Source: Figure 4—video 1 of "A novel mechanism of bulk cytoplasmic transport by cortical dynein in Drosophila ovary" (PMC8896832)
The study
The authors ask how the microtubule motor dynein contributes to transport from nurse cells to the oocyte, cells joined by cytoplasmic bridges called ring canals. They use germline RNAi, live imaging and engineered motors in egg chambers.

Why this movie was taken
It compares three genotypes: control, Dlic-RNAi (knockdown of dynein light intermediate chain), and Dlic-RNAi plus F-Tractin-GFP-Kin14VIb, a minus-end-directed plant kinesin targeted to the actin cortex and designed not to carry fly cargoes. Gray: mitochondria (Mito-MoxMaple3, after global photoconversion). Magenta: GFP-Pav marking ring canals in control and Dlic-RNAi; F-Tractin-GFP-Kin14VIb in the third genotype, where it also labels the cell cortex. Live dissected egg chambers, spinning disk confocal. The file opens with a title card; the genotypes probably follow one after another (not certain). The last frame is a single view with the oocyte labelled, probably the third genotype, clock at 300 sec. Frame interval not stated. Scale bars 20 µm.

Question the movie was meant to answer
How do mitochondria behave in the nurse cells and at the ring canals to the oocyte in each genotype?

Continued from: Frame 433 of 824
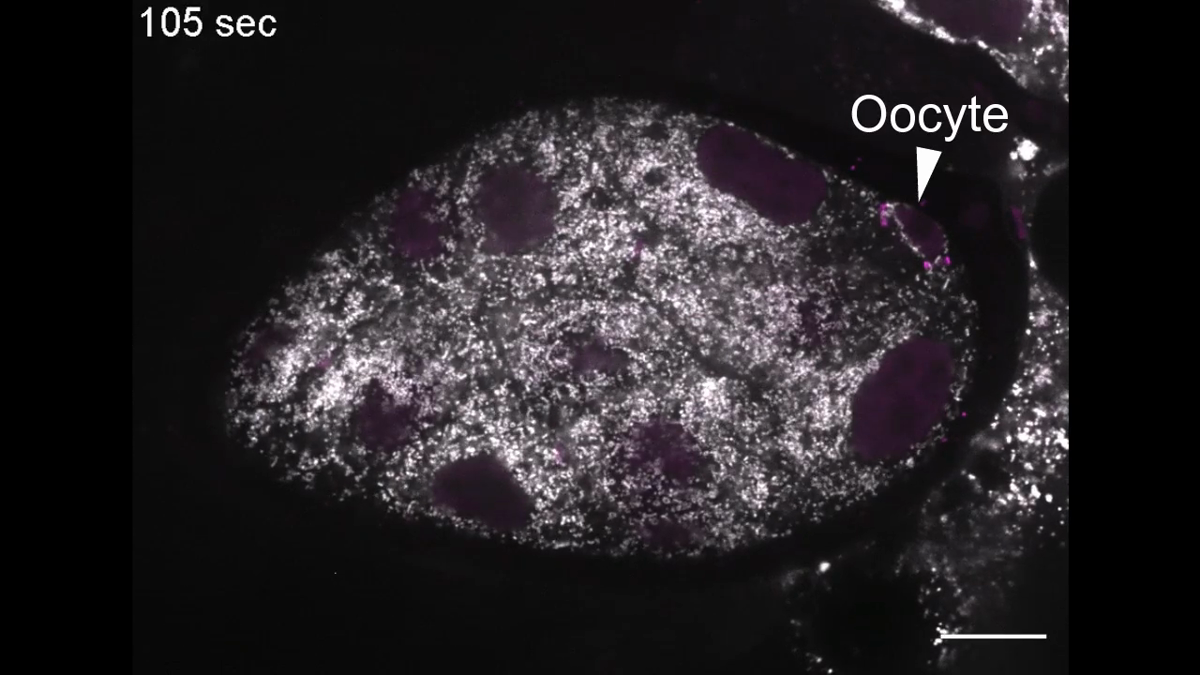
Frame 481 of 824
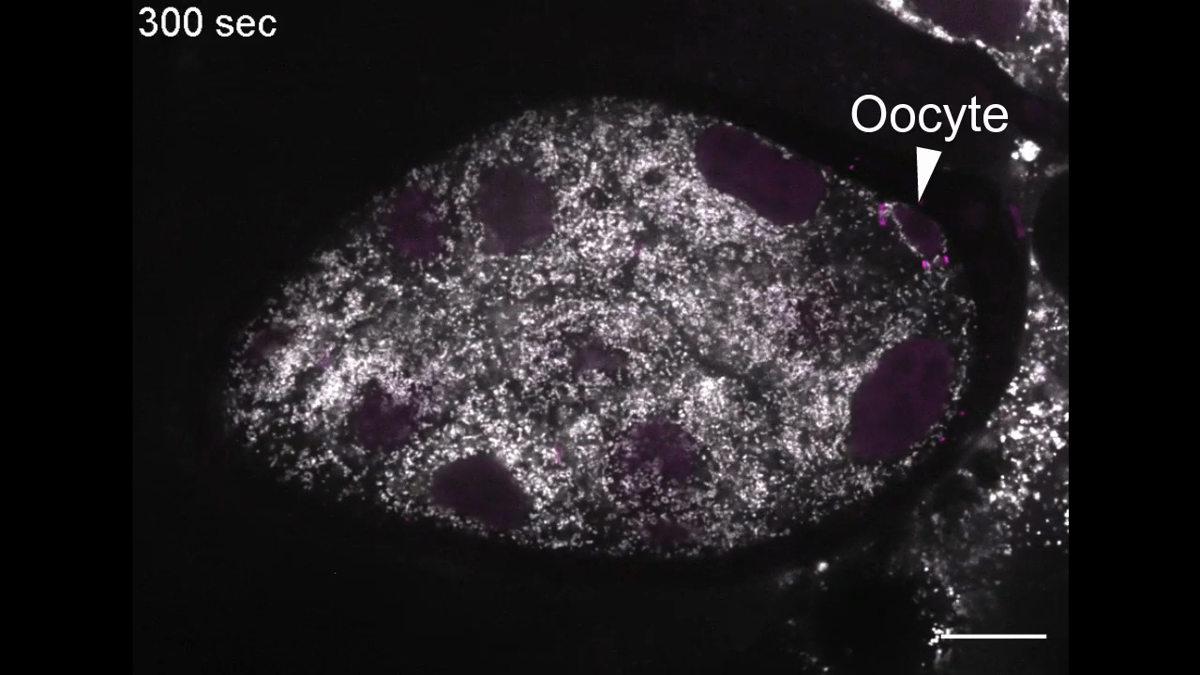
The Dlic-depleted nurse cells stay stalled for the rest of the 300 sec run, so the stillness is sustained rather than a pause between bursts of movement. The mitochondria hold their positions almost one by one, and the dense clusters do not spread into the sparse cytoplasm beside the oocyte. Whatever motors remain produce neither flow nor obvious runs of single organelles, and the crowded cytoplasm evidently limits free diffusion of bodies this large.

The nurse-cell nuclei also largely keep their outlines. This is compatible with dynein-dependent forces moving the control nuclear edge, but that change was modest, so it is weak support and cannot separate dragged cytoplasm from direct pulling.

At the oocyte border, the lower GFP-Pav-marked canal keeps its two cut edges apart, and the mitochondrion lying in its gap stays there throughout. An organelle that has room to pass but does not move makes missing force the likelier explanation than a closed gate. Slow passage outside this plane, tethering of that organelle, or poor health of the dissected chamber is not excluded.

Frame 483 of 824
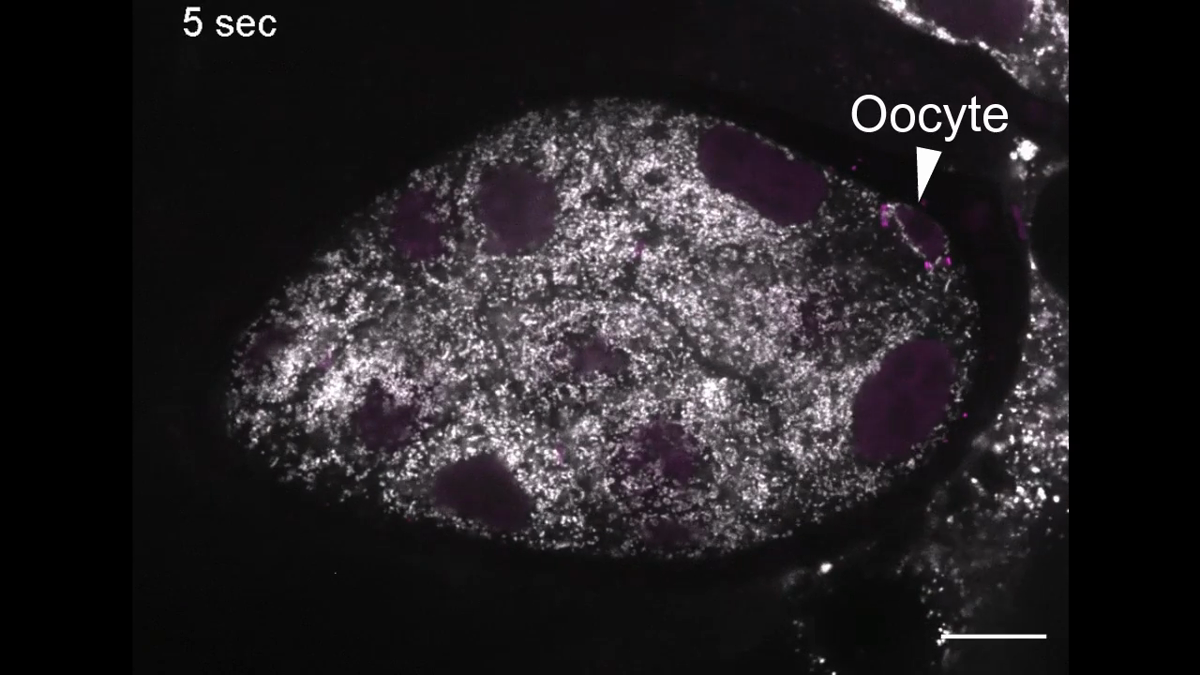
The Dlic-depleted egg chamber has not advanced: its clock has restarted at 5 sec, so this is a replay. The jump does put the start of the run beside its end, giving a direct test of net displacement over nearly five minutes.

Across that span the whole chamber drifts by about 0.4 µm; relative to that drift, the nurse-cell mitochondria stay within about 0.2 µm of where they began. Dense territories, sparse zones and nuclei match, and so do individuals: the elongated mitochondrion near the lower GFP-Pav-marked canal, and the rod lying in its gap, are recognisable at both times with only slight changes of angle. Neither a current nor appreciable wandering of single organelles survives the knockdown. That is the pattern expected if dynein-dependent forces normally agitate the whole cytoplasm, and other motors and diffusion add little for mitochondria on this time scale. The oocyte's mitochondrial rim shows no clear gain, consistent with little or no delivery through its canals.

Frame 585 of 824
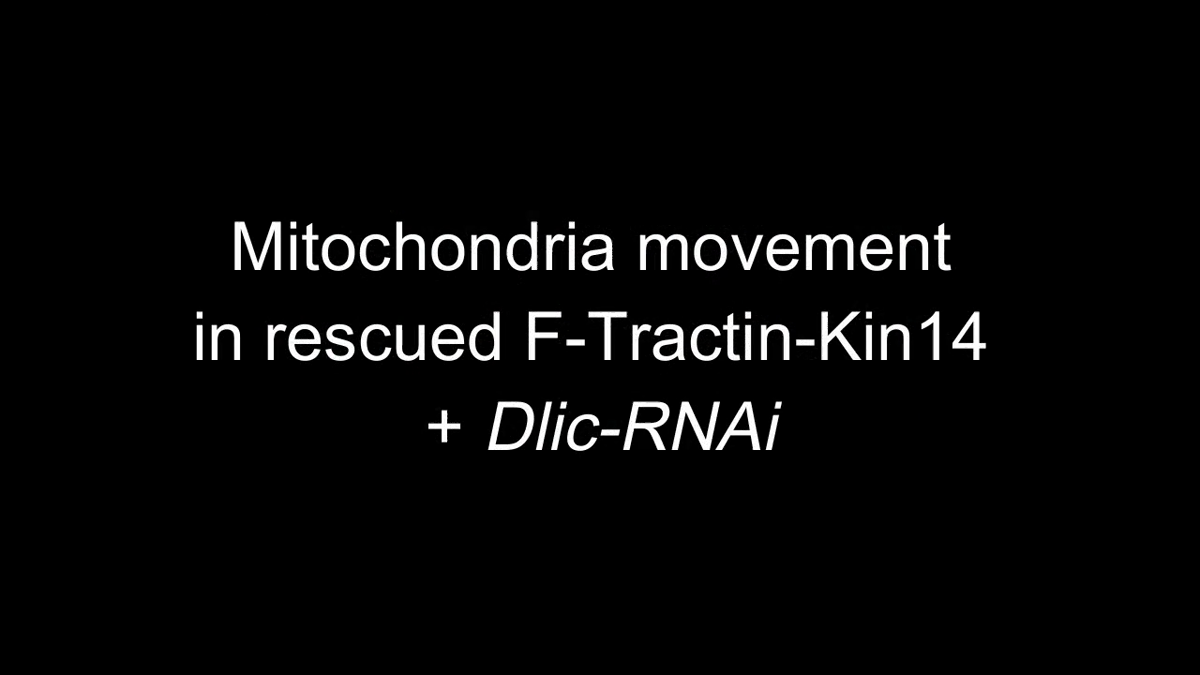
The Dlic-depleted nurse cells show no hidden circulation: this replay of the same 300 sec run fills in the times between its start and end. Throughout, the brightest mitochondrial cluster, the mitochondria-poor lane beside it, the nuclei and even the fine mitochondrial pattern stay in place. The match between start and end therefore does not come from excursions that returned, unless they were completed between successive images about 5 sec apart.

The card now confirms the third genotype, Dlic-RNAi with cortical kinesin-14. Motors held on actin that step toward minus ends should drive microtubules plus end first, dragging nearby cytoplasm. If that suffices, neighbouring mitochondria should move together, despite having no motor designed to carry them. The word "rescued" suggests a chamber whose oocyte had recovered was chosen, so one example will not show how often rescue works. Without GFP-Pav, canals must be recognised from F-Tractin's actin label.

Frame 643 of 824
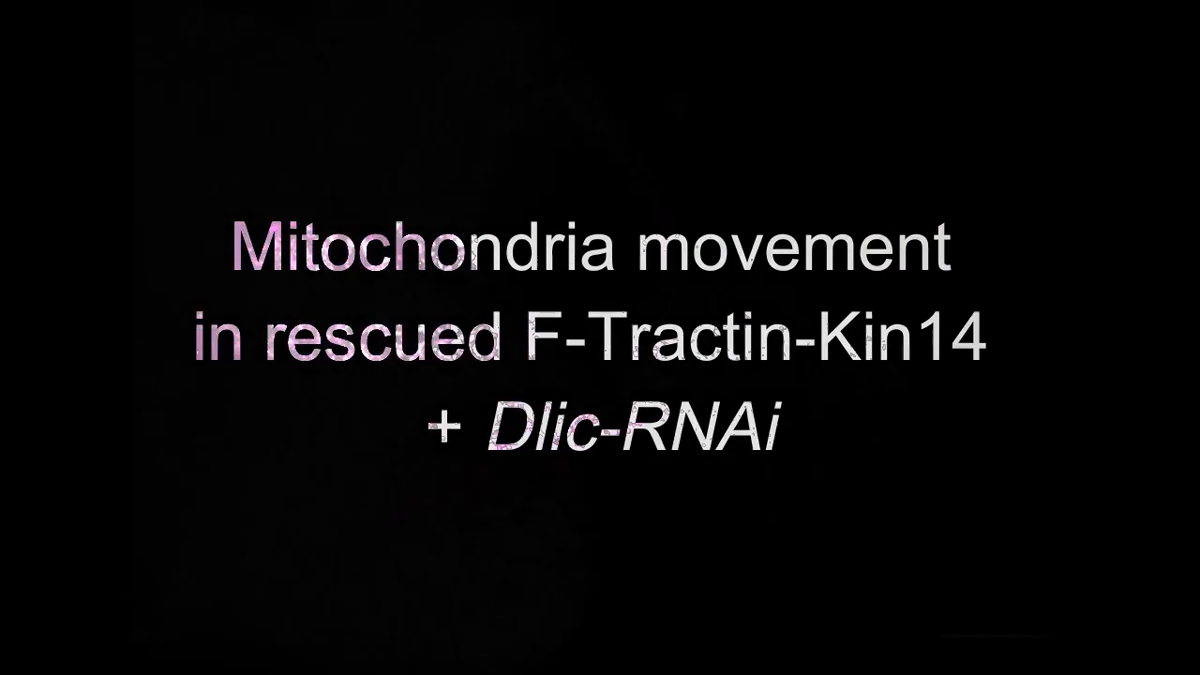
The rescued egg chamber is only starting to fade in behind its card, so no mitochondrial movement can be judged yet. The first trace of F-Tractin-GFP-Kin14VIb is stronger over one part of the chamber, probably the nurse cells, but how much sits at the cortex rather than in the cytoplasm cannot be read through the lettering.

That location matters, because a motor must be anchored for its steps to push microtubules instead of simply carrying itself along them. F-Tractin should also place it on the actin lining the ring canals, where sliding could drive microtubules and nearby cytoplasm through the opening. The motor alone does not set a direction toward the oocyte; that would depend on how the microtubules are oriented and on the geometry of the cells. The useful test is whether neighbouring mitochondria move together through a canal, in contrast to the near-stalled Dlic-RNAi chamber.

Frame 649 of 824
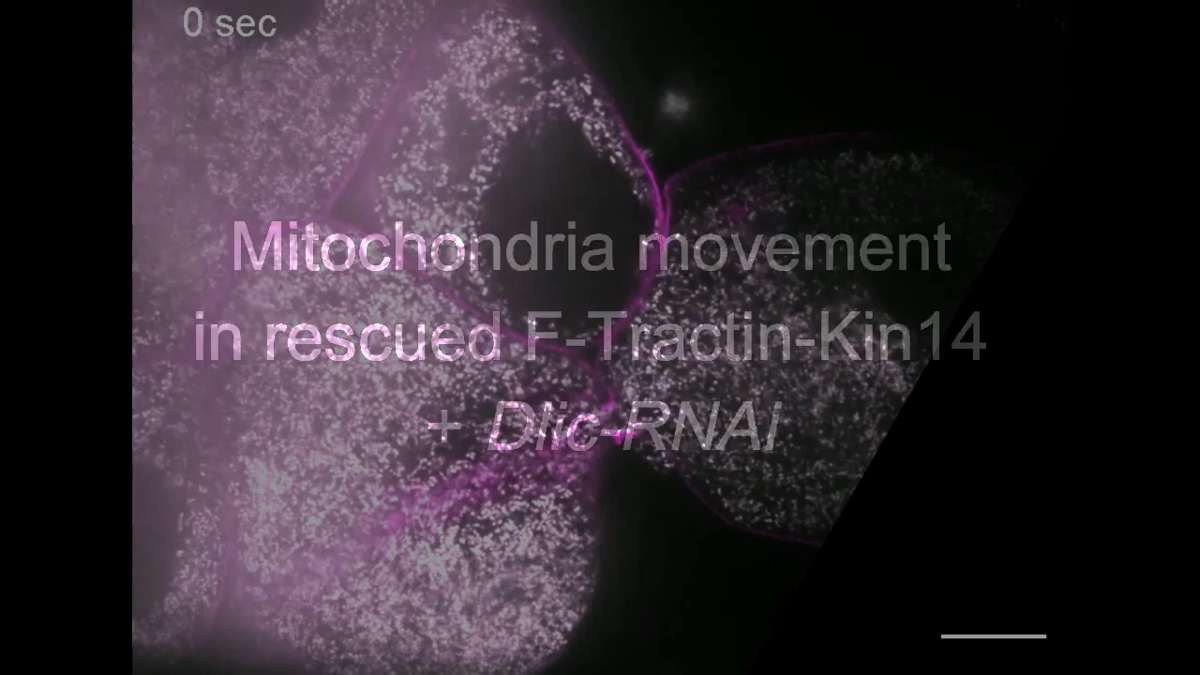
The rescued egg chamber holds a large cell beyond the nurse cells, almost certainly the oocyte, and it is well stocked with mitochondria. It measures about 75 µm across, against about 17 by 8 µm in the Dlic-RNAi example, so this chamber received far more cytoplasm over the preceding days. That fits cortical kinesin-14 restoring supply, although variable knockdown or a difference in age could contribute.

F-Tractin-GFP-Kin14VIb outlines the nurse-cell borders and more thinly the oocyte cortex, where anchored motors could push microtubules. The diffuse signal among the nurse cells may be unanchored motor or out-of-focus cortex. Brighter F-Tractin signal at the narrow nurse cell-oocyte junction, below the large nurse-cell nucleus, probably includes a ring canal, with mitochondria on both sides.

The clock reads 0 sec and the image is only fading in, so the oocyte's contents record past delivery and mitochondrial motion remains untested.

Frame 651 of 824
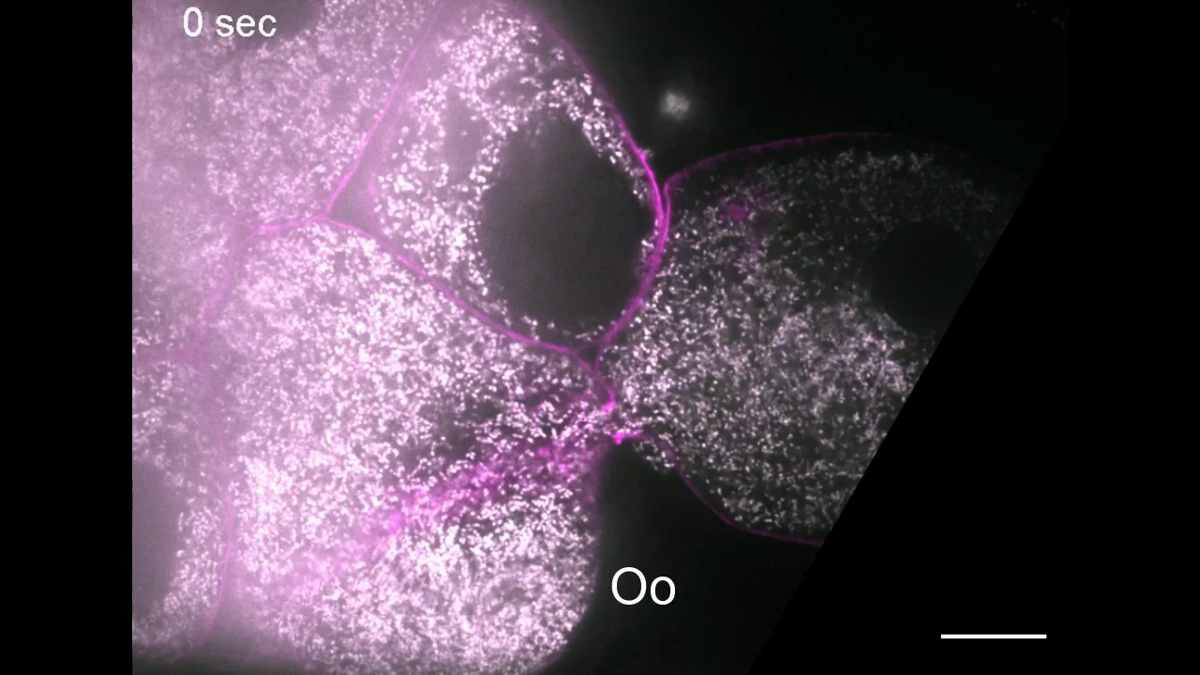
The rescued egg chamber has not moved on from 0 sec, and the brightening is only the end of the fade-in, but its supply route is now readable. The cell beyond the nurse cells is labelled as the oocyte, as the earlier note inferred. It runs out of the recorded field, so its 75 µm is a minimum.

Two strong F-Tractin-GFP-Kin14VIb patches, about 6 µm apart at the nurse cell-oocyte junction, are probably the cut edges of one actin-lined ring canal, now clearer than before. Mitochondria occupy the gap and spread into the oocyte beyond it, unlike the Dlic-RNAi canal, where a lone mitochondrion sat in the gap and only a thin rim lay inside the oocyte.

A band of motor signal runs back from this canal for roughly 45 µm through the nurse-cell region. It could be motor on actin or microtubules leading to the opening, or an obliquely cut boundary between two nurse cells. Mitochondrial motion along it would help decide.

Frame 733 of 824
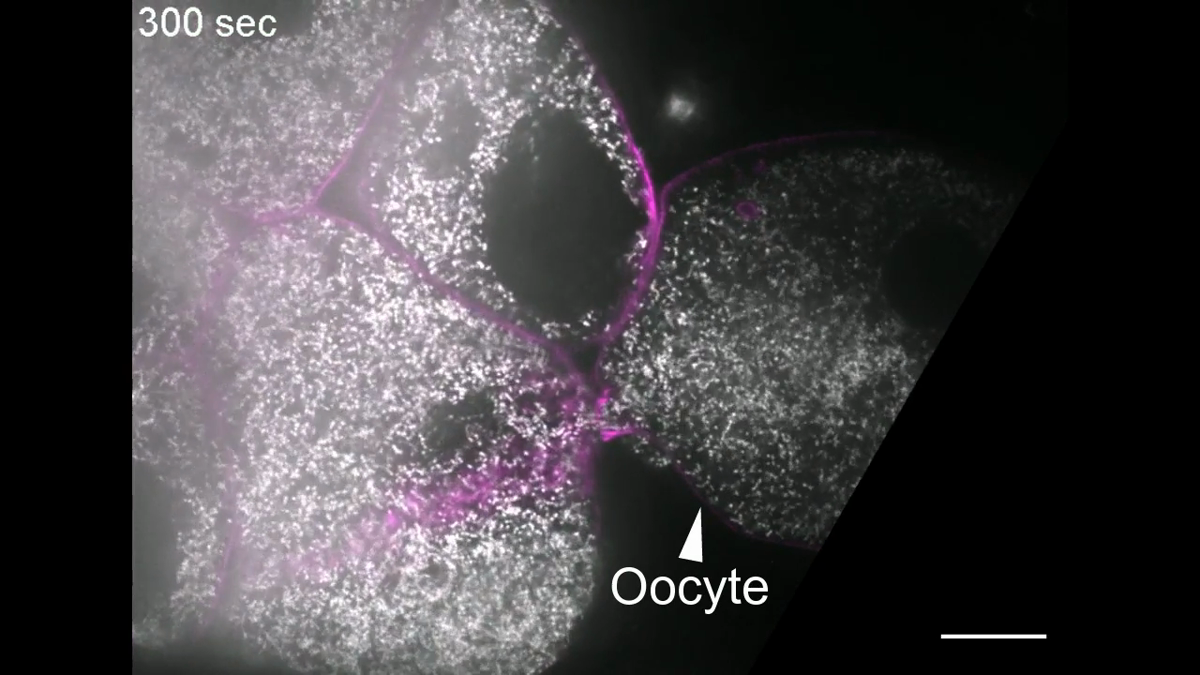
The egg chamber with cortical kinesin-14 is again moving mitochondria into its oocyte, unlike the stalled Dlic-RNAi chamber. Over 300 sec, mitochondria in the F-Tractin-marked gap move toward the oocyte at about 0.03 to 0.04 µm/s, roughly a tenth of the control canal speed. Just inside, they fan out together, at up to about 0.08 µm/s early in the run and about half that later. The cell borders drift only about 1 µm, the other way. Sliding of microtubules by cortical motors could drag cytoplasm like this; residual dynein, or streaming generated within the oocyte, could contribute.

Nurse-cell mitochondria also remix, more slowly than in control. The mitochondria-poor area near the canal keeps its place and roughly 13 µm size while its edge becomes better defined. Mitochondria within a few µm of the canal on the nurse-cell side show no resolvable inflow in this plane.

The motor-rich band stays in place too, favouring an obliquely cut boundary or other anchored actin over a stream toward the canal. The motor signal fades while the mitochondrial signal does not, probably through bleaching.

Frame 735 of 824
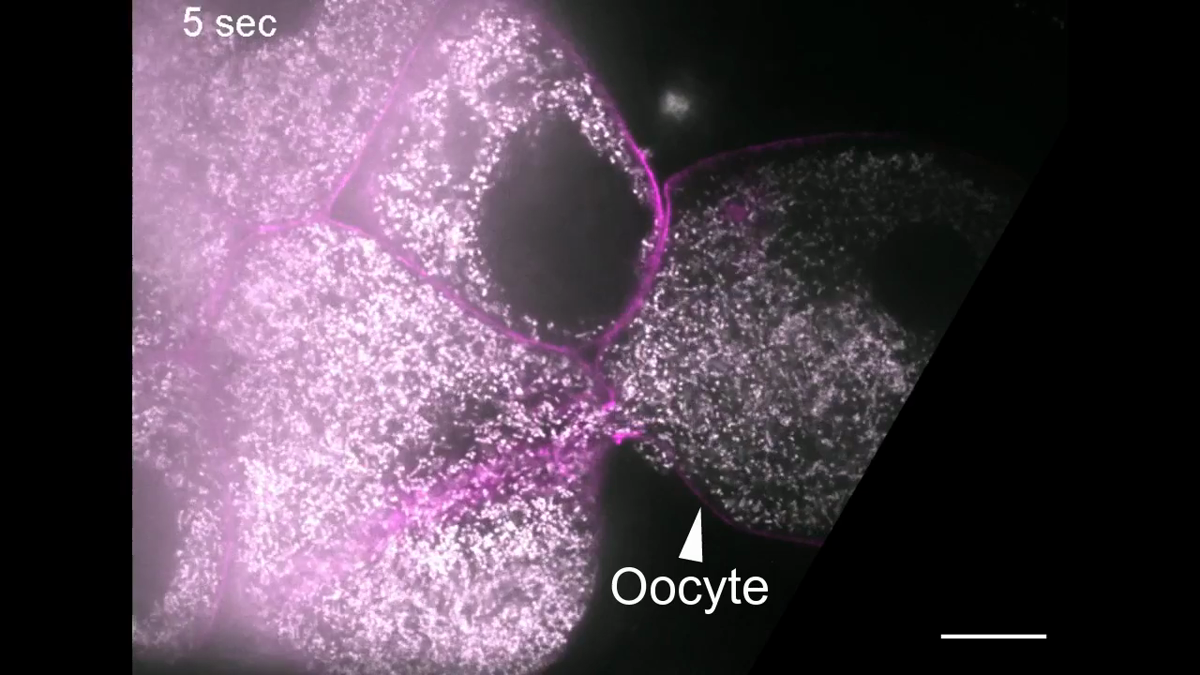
The egg chamber with cortical kinesin-14 is not moving backward: its clock has restarted at 5 sec, so this is a replay. It allows the same start-to-end test used for Dlic-RNAi, with the opposite result. The fine mitochondrial pattern in the nurse cells at 5 sec no longer matches that at 300 sec, whereas the Dlic-depleted mitochondria kept their positions almost one by one. The mitochondria-poor area beside the canal is an exception: it occupies the same place at both times, only with a clearer edge at the end. Nurse-cell borders differ by only about 1 to 2 µm, so whole-cell drift cannot account for the remixing. Sliding microtubules could stir the cytoplasm this way, though two endpoints cannot show shared direction.

At the canal, mitochondria form short files from the nurse cell through the F-Tractin-marked gap at 5 sec and look sparser on its nurse-cell side at 300 sec. Passage may be uneven, or the plane may have shifted slightly. The stronger motor signal at 5 sec supports bleaching during the run rather than motor leaving the cortex, which stays outlined at both times.

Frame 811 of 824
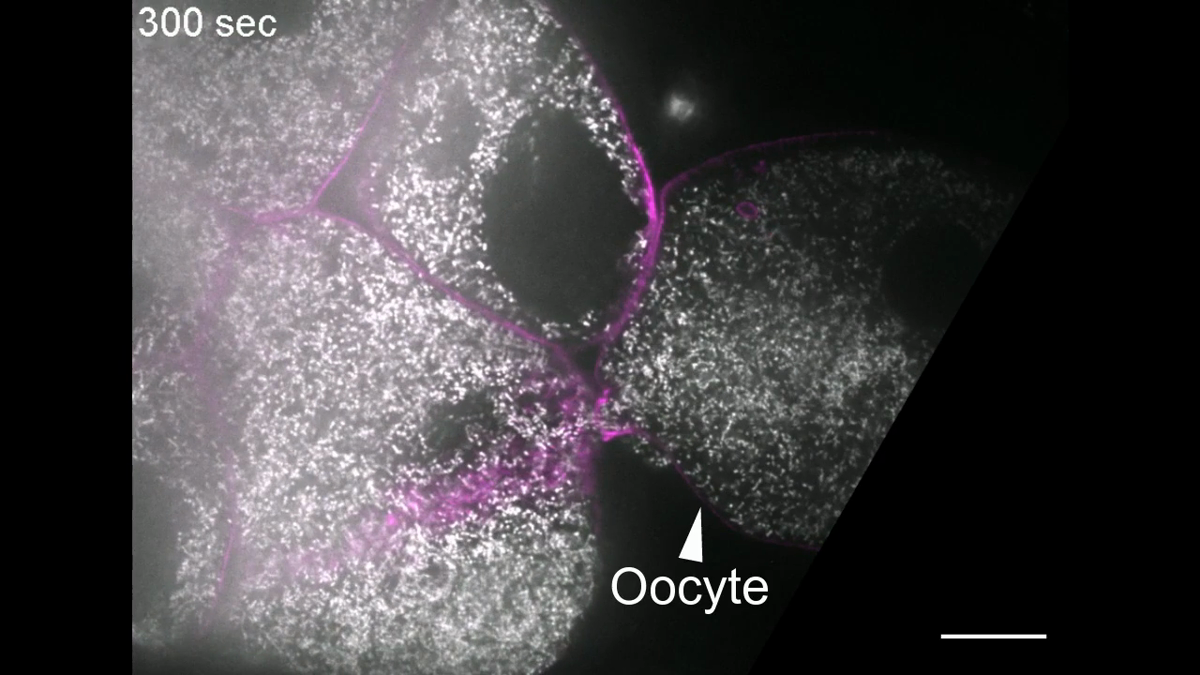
The nurse cells with cortical kinesin-14 keep rearranging their mitochondria in this replay, and the oocyte again takes up the stream from the canal. Mitochondria cross the F-Tractin-marked gap slowly in the oocyte direction and spread inside it, then curve along the oocyte rather than collecting in a plume. Oocyte cytoplasm farther from the canal drifts more slowly, so part of this motion could be the oocyte's own streaming.

The mitochondria-poor area beside the canal fluctuates in outline but persists at about the same size, with a sharper edge late in the run. Because mitochondria never invade it lastingly, it could be the cap of this nurse cell's own nucleus near the focal plane. Slight focal drift would sharpen it, and would also explain why a diffuse F-Tractin patch in the oocyte resolves into a ring about 4 µm across. That ring shifts by a few micrometres relative to the canal, so it rides in the cytoplasm rather than being fixed to the cortex.

Continued entry and the large, stocked oocyte fit minus-end motors on the cortex restoring supply by sliding microtubules, which remain unseen here.

